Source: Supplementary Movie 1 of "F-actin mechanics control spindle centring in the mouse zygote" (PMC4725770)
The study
The authors film living mouse zygotes made by in vitro fertilization and ask how the maternal and paternal DNA, and later the spindle, are positioned in the cell around the first embryonic division. At the start of this period the two sets of DNA lie in two separate nuclei, the male and female pronuclei. These zygotes lack true centrosomes and astral microtubules.

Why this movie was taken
It is the untreated control and basic description, before any drug or mutant construct is used. The embryo was injected with RNA for histone-RFP (His-RFP, shown in purple/magenta), which marks DNA; this signal is a Z-projection over 20 µm. It is overlaid on a transmitted-light image (grey). Single panel, spinning disk microscope, 37 °C. There are 5 frames: the first two are 12 h apart, then one every 1 h, so 0, 12, 13, 14 and 15 h counted from the first frame. No clock is printed. Scale bar 10 µm.

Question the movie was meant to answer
Where in the embryo is the labelled DNA at each time, and how do its position and arrangement, and the shape of the embryo, change over these hours?

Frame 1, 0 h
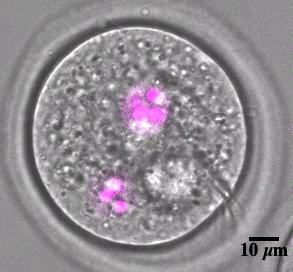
The zygote is in interphase, with the two parental genomes still in separate pronuclei. Histone-RFP marks a larger chromatin mass roughly 10 µm from the cell centre and a smaller one much nearer the cortex, about 30 µm apart in projection. Both show bright clumps within a fainter halo, which fits decondensed chromatin with denser regions, probably around nucleolar precursor bodies, plus free nucleoplasmic histone. The larger is probably the male pronucleus, since it usually outgrows the female, but this label cannot identify parentage. The granular patch beside the smaller pronucleus carries no histone signal and could be clustered organelles or an out-of-focus polar body.

The cell is a smooth sphere about 70 µm across inside its zona pellucida, with no furrow. Normally the pronuclei form near the cortex, replicate their DNA while moving inward, then break down so that one spindle can divide the cell evenly. In many other zygotes, sperm centrosomes and astral microtubules do the centring. Mouse zygotes lack both, so the force must come from elsewhere, plausibly cytoplasmic F-actin, myosin-driven motion or non-centrosomal microtubules. This untreated embryo sets the baseline: whether, when and how accurately the DNA reaches the centre. Here one mass is already fairly central and the other is not.

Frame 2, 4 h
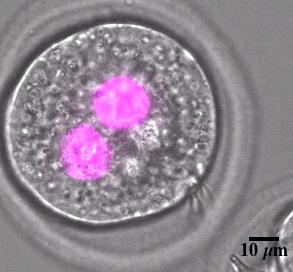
The pronuclei have gathered around the cell centre but stay separate and in interphase. By the acquisition schedule this frame is 12 h, not the 4 h on its label. Their centres are now about 20 µm apart instead of 30. The formerly peripheral pronucleus did most of the travelling, from roughly 22 to 13 µm off centre, while the other came only about 2 µm closer, so the pair now straddles the centre. That averages under 1 µm per hour, though the gap hides the path. The force is not visible. In other mouse zygotes the slow inward phase needs microtubules and dynein as well as an intact actin cytoskeleton [PMC7864974], so both systems remain candidates here.

Histone-RFP now fills both nuclei with sharp borders, consistent with more translated and imported histone and decondensed chromatin. Both pronuclei have grown, the smaller most (labelled area from about 12 to 18 µm across, against about 16 to 19 µm), although the dim early label makes the starting sizes approximate. Neither condensed chromosomes nor envelope breakdown is evident. The outline is slightly less round, but no furrow has formed. The unlabelled granular material now lies as patches beside the pronuclei. With no polar body visible at the cell's edge, these could be an out-of-focus polar body above or below the zygote as easily as clustered organelles.

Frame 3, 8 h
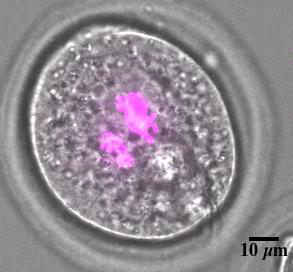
The zygote has entered its first mitosis within this single hour (13 h by the acquisition schedule, not 8 h). The histone-RFP no longer fills two sharp-edged nuclei. It marks two compact, lumpy masses with projecting pieces, as expected for condensed chromosomes. A faint histone haze now tints the surrounding cytoplasm, probably soluble histone released from the nuclei, so the envelopes have very likely broken down.

The masses have come from about 20 to 12 µm apart, and their midpoint lies within about 2 µm of the cell centre. This hourly change far outpaces the earlier average drift, though condensation itself shifts each mass's centre. A spindle assembling from non-centrosomal microtubules probably helps gather them, but it is unlabelled. Because the groups are unequal, ragged and sit where the pronuclei were, they are probably parental genomes in prometaphase rather than separating anaphase sets. The cell is slightly elongated but has no furrow.

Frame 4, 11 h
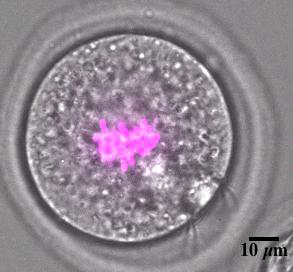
The two parental chromosome sets have gathered on what is probably a shared metaphase plate, about 14 h into filming by the acquisition schedule. Histone-RFP now marks one continuous band about 22 µm long, with chromosome arms projecting from both long sides, so this is late prometaphase or metaphase, with no sign of sister separation. This supports the earlier reading of two parental groups. In other work, parental genomes stay in separate territories on the first spindle; a projection cannot resolve that here.

The band lies within about 2 µm of the cell centre, similar to the groups' earlier midpoint, so the DNA came together while staying central. Unlabelled spindle microtubules probably aligned the chromosomes. The zygote has also gone from slightly elongated to almost circular, consistent with mitotic rounding by rising cortical actomyosin tension. That tension could help fine centring, but it is not measured here. No furrow has formed.

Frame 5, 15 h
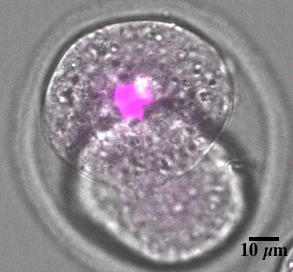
The zygote has passed through anaphase and furrowed into a two-cell embryo within this hour. Two rounded blastomeres with their own outlines now share the zona, stacked roughly across the former chromosome plate, as expected if the spindle set the cleavage plane. They overlap at different depths, so the division axis tilts through the focal planes or the daughters shifted afterwards. The final cut between them cannot be seen; in other mouse two-cell embryos a bridge keeps passing cytoplasmic protein for about 15 h [PMC8843819].

Histone-RFP marks one compact mass about 12 µm wide in the sharply focused blastomere, with a few short lobes instead of the earlier long arms. This fits a segregated chromosome set in telophase or an early re-forming nucleus; lingering cytoplasmic histone haze suggests nuclear import has barely resumed. The mass lies within a few micrometres of that cell's projected centre. The sister shows no sharp mass, only a weak, diffuse histone patch near its centre, about 35 µm from the bright set. This is probably its chromatin blurred at a different depth, though uneven soluble histone could look the same.

Both daughters are large and broadly similar, consistent with central DNA yielding near-equal division, though tilt and defocus prevent comparing volumes. Anaphase and furrow ingression, probably actomyosin-driven, fell between frames.

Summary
This untreated zygote brings two separate parental genomes to its centre, joins them in one chromosome array and divides there. Times follow the acquisition schedule (frame labels differ). At 0 h, interphase pronuclei lay about 30 µm apart, the smaller well off centre. By 12 h both had grown and filled with histone-RFP, and they were about 20 µm apart around the cell centre, mainly because the peripheral one had moved inward. By 13 h the chromosomes had condensed into two groups about 13 µm apart, with a cytoplasmic histone haze implying envelope breakdown. By 14 h they formed one central band, probably a metaphase plate, and the slightly elongated cell had become nearly round. By 15 h there were two blastomeres, whose final separation cannot be judged. Without true centrosomes or astral microtubules on the pronuclei, actin and non-centrosomal microtubules with dynein, both needed in other mouse zygotes [PMC7864974], probably drive the slow approach; spindle microtubules probably align the chromosomes, and mitotic cortical tension may refine centring. None of these was labelled.

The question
The DNA starts off-centre as two masses about 10 and 22 µm from the cell centre (0 h). It then lies as a pair straddling the centre (12 h), as two closer condensed groups whose midpoint is within about 2 µm of it (13 h), and as one band equally central (14 h). The cell goes from round to slightly irregular (12 h), slightly elongated (13 h), round again (14 h) and two-celled (15 h), with one compact DNA mass in one daughter and a weak, diffuse histone patch near the centre of the other, probably its blurred DNA. The movie answers position, arrangement and shape clearly in projection at these times, but only partly overall: the 12 h gap hides the pronuclear path, anaphase is missed, depth is lost and the sister DNA is not resolved. It does not identify forces.

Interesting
First, at 13 h the chromosomes form two elongated, roughly parallel groups. In other mouse zygotes separate spindles form around each parental genome before aligning [PMC8563290], and this would fit. Confidence is low to moderate, since the spindle is unlabelled and one time point cannot exclude simple delayed merging. Minute-scale 3D imaging of microtubules, kinetochores and parent-specific DNA tags would test it.

Second, the cell loses its roundness at 12–13 h and regains it by 14 h. Cortical tension may rise only once mitosis is under way; another control of this study is likewise oval around envelope breakdown and rounder half an hour later. However, mouse zygotes also cycle between rounder and distorted shapes in interphase and mitosis [PMC8713988], so one elongated frame may be a passing deformation. The shape change is fairly certain, its cause is not. Micropipette aspiration and live F-actin or myosin reporters, in several embryos, would test it.

Third, unlabelled granular patches lie near the DNA in projection from 0 to 14 h, and one lies beside the daughter DNA at 15 h. No polar body shows at the cell's edge, so at least some of this material may be a polar body, perhaps fragmented, lying above or below the cell. Organelles carried with the nuclei and spindle are the alternative. Confidence is low either way. Mitochondrial, ER and membrane dyes with full-depth stacks would distinguish these.

